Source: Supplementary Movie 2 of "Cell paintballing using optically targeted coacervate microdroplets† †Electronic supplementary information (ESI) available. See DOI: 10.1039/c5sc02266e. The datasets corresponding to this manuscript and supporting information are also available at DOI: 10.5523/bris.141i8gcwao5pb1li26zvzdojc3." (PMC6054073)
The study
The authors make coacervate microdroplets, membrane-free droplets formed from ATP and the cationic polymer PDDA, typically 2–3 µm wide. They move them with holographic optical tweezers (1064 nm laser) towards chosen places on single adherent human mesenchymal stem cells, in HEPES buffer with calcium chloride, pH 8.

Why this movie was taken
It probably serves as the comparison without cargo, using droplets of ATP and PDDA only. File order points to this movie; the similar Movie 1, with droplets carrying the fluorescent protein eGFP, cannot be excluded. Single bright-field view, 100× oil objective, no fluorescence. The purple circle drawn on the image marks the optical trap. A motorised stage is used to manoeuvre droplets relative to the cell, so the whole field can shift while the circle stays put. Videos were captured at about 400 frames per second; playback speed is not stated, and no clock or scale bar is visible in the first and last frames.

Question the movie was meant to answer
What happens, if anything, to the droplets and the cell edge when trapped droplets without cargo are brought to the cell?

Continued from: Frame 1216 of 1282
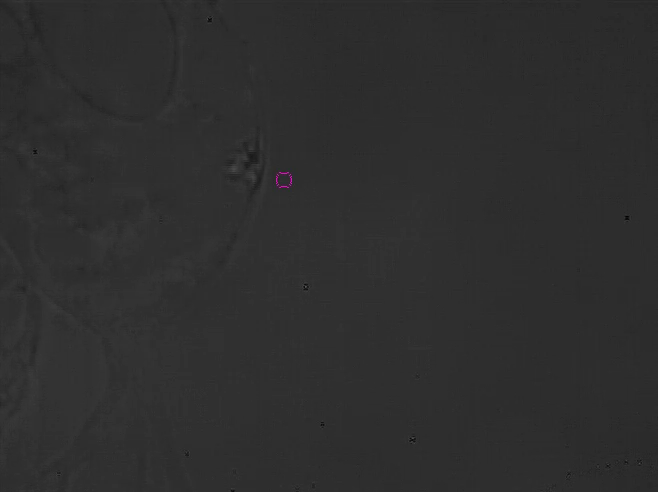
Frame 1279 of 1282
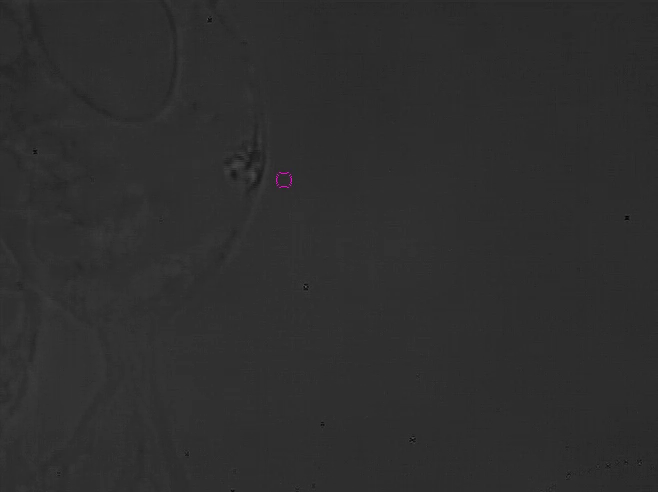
The coacervate material ends the movie still lodged at the cell periphery, without detaching, spreading along the margin or moving toward the cell interior. Early in this interval a compact dark spot sharpens on the cluster's inward side and then persists, beside small pale patches, while the overall footprint hardly changes. Vacuoles or other inclusions inside the ATP–PDDA liquid remain the likeliest source of this structure. The stalk's borders soften as the spot appears, so focus probably helps reveal it.

The dark stretch of margin I singled out last time is now weaker and blends into the cluster's dark marks, making local membrane thickening less convincing. The cell's outline and granules move only slightly in this interval, and no bleb or cup appears.

Overall, droplet and cell have stayed closely associated with the trap mark left behind, which fits adhesion through PDDA. The cell shows no gross damage, but it has shortened: nucleus and stalk end are closer by nearly a fifth than when the droplet crossed the margin. Neither uptake nor purinergic signalling can be judged from bright-field alone.

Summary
ATP and the polycation PDDA condense into a membrane-free liquid droplet, and PDDA could bind it to the cell's negatively charged surface. From frames 1 to 70 the stage carries the mesenchymal stem cell toward the trapped droplet. Between frames 88 and 91 the droplet jumps across the projected margin, leaving its fixed trap mark behind. By frame 169 it is a lopsided body with a dark inner crescent, and it creeps inward more slowly until about frame 499. This fits adhesion and partial wetting, although tilt could look similar. From frame 673 the material alternates between a pale patch, a ringed body and a mottled cluster, partly through focus changes. It remains beside the margin at frame 1279.

The cell responds too. The distance between its nucleus and the stalk is steady from frame 43 until the droplet crosses, then begins to fall. It shrinks slowly at first, faster between about frames 673 and 1102, and is down by nearly a fifth at frame 1276. Granules, stalk and lower margin move by graded amounts toward the nucleus, so this is retraction and not stage drift.

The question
The movie largely answers it. A droplet of ATP and PDDA alone is captured at the cell edge, stays there and changes appearance (172, 511, 1279). The trap mark never moves, while the material ends more than two droplet widths from where the trap held it and keeps nearly the same position relative to the stalk junction. That favours attachment over trapping, and droplets carrying cargo in the companion movies also leave their marks on contact. The paper's supplement interprets the event as droplet–membrane fusion that does not depend on cargo; bright-field here shows capture, but not fusion or uptake.

The margin beside it shows no clear bleb, cup or tear. The cell as a whole shortens from the time of contact. With one cell, a brief period before contact and no untouched cell, I can't attribute this to the droplet. ATP release and signalling can't be judged in bright-field. File order identifies this as Movie 2, without cargo, but the image itself can't confirm the contents.

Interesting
First, the cell body starts to shorten as the droplet arrives, and its lower margin draws in. This could be actomyosin contraction, perhaps after purinergic signalling, or a response to laser heating, buffer or the stage movement. I am fairly sure of the shape change and its onset, and unsure of its cause; the true time scale is also unknown. Compare droplets, laser alone and no treatment, with calcium imaging, apyrase and blebbistatin.

Second, the single droplet becomes a mottled cluster. Vacuoles could form as ATP or PDDA redistributes at the membrane. No second droplet is seen to arrive, and droplets in a companion movie also develop rims and inclusions after contact, so I have moderate confidence, limited by the focus changes. Labelled PDDA with confocal z-stacks would test it.

Third, the droplet's inward side creeps and slows while its outer side barely moves, suggesting viscous wetting limited by membrane adhesion. It moves away from the trap mark, so trap pull is unlikely, but tilt remains possible and my confidence is low to moderate. Switch the trap off after contact, remove surface heparan sulphate enzymatically, and measure contact shape from the side.

